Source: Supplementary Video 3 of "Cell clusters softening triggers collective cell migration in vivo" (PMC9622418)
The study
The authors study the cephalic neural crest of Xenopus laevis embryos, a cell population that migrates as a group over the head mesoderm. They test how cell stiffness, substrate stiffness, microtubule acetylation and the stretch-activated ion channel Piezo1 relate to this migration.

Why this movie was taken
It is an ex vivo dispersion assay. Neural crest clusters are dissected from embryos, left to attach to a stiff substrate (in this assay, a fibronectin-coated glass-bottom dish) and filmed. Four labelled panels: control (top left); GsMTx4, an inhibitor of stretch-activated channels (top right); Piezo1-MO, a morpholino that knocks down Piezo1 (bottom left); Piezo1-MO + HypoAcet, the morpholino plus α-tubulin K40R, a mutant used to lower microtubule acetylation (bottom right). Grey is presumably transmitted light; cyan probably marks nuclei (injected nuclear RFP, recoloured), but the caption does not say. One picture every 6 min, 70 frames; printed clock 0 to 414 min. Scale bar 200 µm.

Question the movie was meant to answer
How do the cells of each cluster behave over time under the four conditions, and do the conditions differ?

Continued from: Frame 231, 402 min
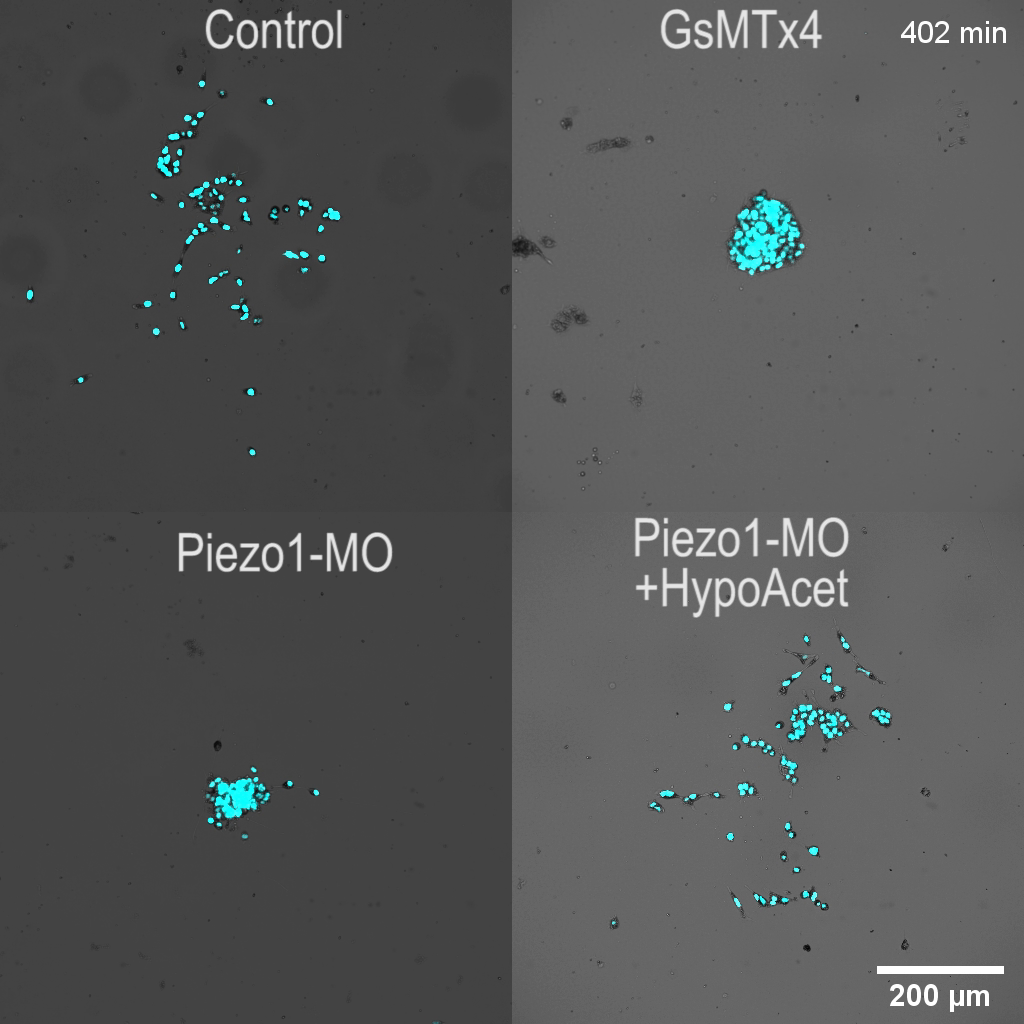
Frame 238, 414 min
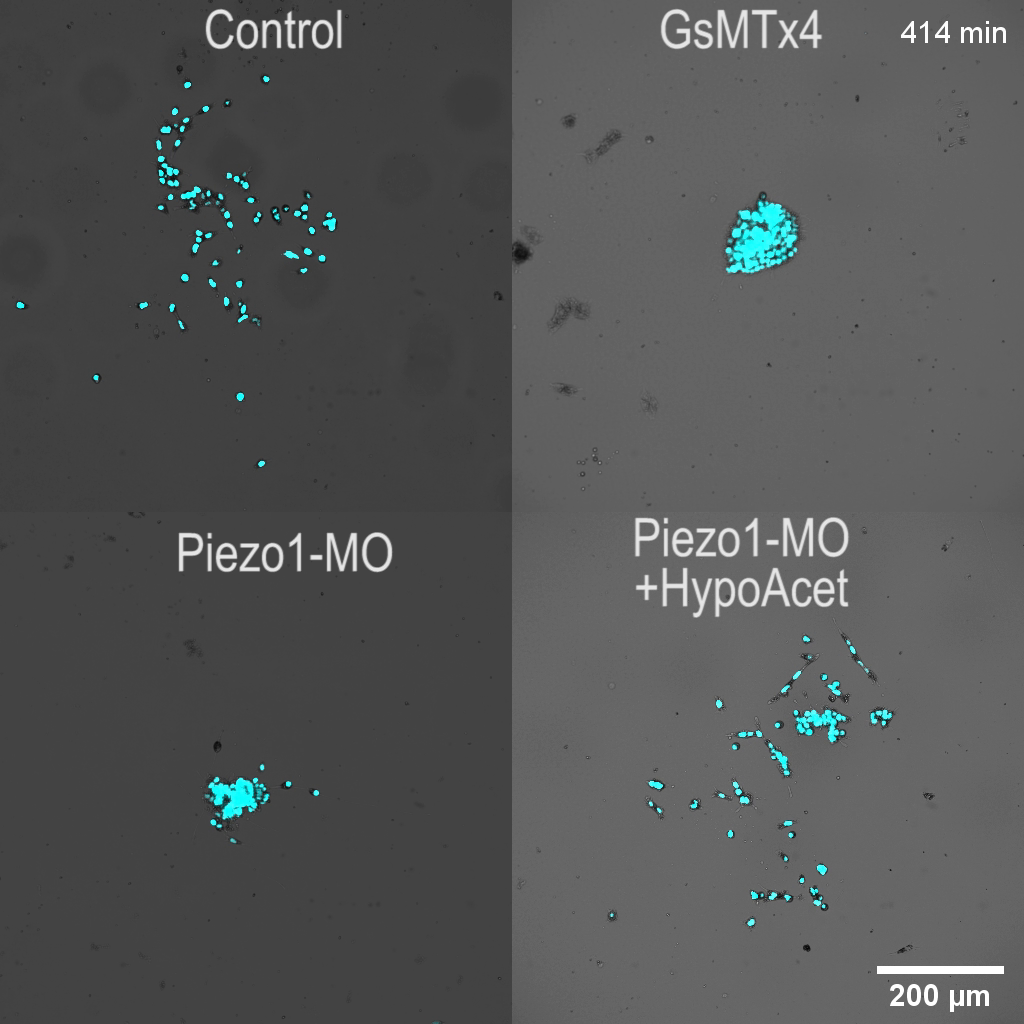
Neural crest cells finish with the conditions clearly different, although contacts are still turning over where cells disperse. Control cells unravel the upper clump into a curved, spaced chain whose lower end closes much of the gap to the lower core group, so the "complete" split I described is already partly reversing. The file below breaks into a small clump and singles; two far cells move about 20 µm outward, while another returns a similar distance.

GsMTx4 cells skew their sheet toward one corner without shedding a labelled cell. Piezo1-MO cells keep their mound, but the dim nucleus below shifts about 20 µm, supporting a real, rare release.

Piezo1-MO + HypoAcet cells link two upper spindles end to end and break the left file. Beside the lowest row, a spindle that was already free pulls in its rear, rounds up and jumps nearly 40 µm, as migrating cells do when a trailing adhesion lets go.

These outcomes fit stretch-channel activity promoting separation, and reduced acetylation bypassing Piezo1 loss. Other work conflicts: earlier Xenopus explants on fibronectin dispersed more, not less, after Piezo1 knockdown or GsMTx4 (PMC8714065). Unmeasured stiffness, the head start and single clusters leave the mechanism untested here.

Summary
Neural crest cells disperse when edge cells pull on fibronectin and release their neighbours faster than they re-form contacts. Control cells started mostly clustered (0 min), strung a file from the edge by 144 min, loosened their core by 252 min and divided it around 378-402 min. By 414 min they were singles, pairs and chains spread over about 500-600 µm, and the area enclosing them had grown about 16-fold. Release was reversible: free groups often rejoined, and the core partly closed up again at 276 and 330 min. Single cells ran at roughly 1-3 µm/min with pauses, probably reflecting contact inhibition opposed by co-attraction.

GsMTx4 cells lengthened, swung and rounded one sheet, yet no labelled cell left it and its enclosed area ended where it began. Piezo1-MO cells kept a crowded mound. Its few outliers crawled up to about 33 µm in 30-36 min early on, almost stopped after about 230 min, and were joined by one or two late releases. Piezo1-MO + HypoAcet cells began flatter and partly detached, branched by 144 min, and by 414 min had scattered around a compact remnant, spanning about 450 µm, a roughly 6-fold larger area than at their start.

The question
The conditions differ clearly: control and Piezo1-MO + HypoAcet cells disperse, whereas GsMTx4 and Piezo1-MO cells stay together. The 0, 144, 252 and 414 min frames show this best. The movie answers the descriptive question for these clusters, but the causal one only partly. The result fits stretch-channel activity promoting separation, and lower acetylation offsetting Piezo1 loss. Three things limit that. First, each condition has one labelled cluster, and controls vary: in the study's Supplementary Video 1 a control cluster stays whole for about 300 min and has shed only a few cells by 414 min. Second, the double-treated cells had a head start, and HypoAcet cells alone in that video scatter about as far, with a roughly 5-fold larger area, so lower acetylation might simply add dispersal. Third, earlier Xenopus explants on fibronectin dispersed more after Piezo1 knockdown or GsMTx4, through faster adhesion turnover and more Rac1 activity (PMC8714065). Stiffness, acetylation and channel activity are not measured here.

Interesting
1. GsMTx4 cells stay mechanically active: their sheet stretched to about 155 µm (66 min) and 160 µm (228 min), and later refilled a nucleus-poor patch (300-402 min). Stretch channels may matter more for contact release than for traction. Low to moderate confidence, because in the earlier study Piezo1 loss did not change when cells dissociated (PMC8714065); traction force microscopy with cadherin imaging would test it. Nearby unlabelled clumps split, so their identity and drug exposure need checking.

2. Piezo1-MO cells stay heaped, whereas GsMTx4 cells form a broader sheet. Long-term knockdown may impair spreading or adhesion beyond acute channel block, or the explants may simply have differed in size or attachment. Low confidence; 3D imaging of size-matched clusters, morpholino rescue and acute Piezo1 activation would help.

3. Piezo1-MO + HypoAcet cells include long spindles joined end to end (414 min), while most control singles look compact. HypoAcet cells alone in Supplementary Video 1 form similar spindles, so lower acetylation may change cell shape whether or not Piezo1 is present, and restore separation by a different mechanical route. Moderate confidence, because the panels differ in contrast; membrane labelling and shape tracking would test it.

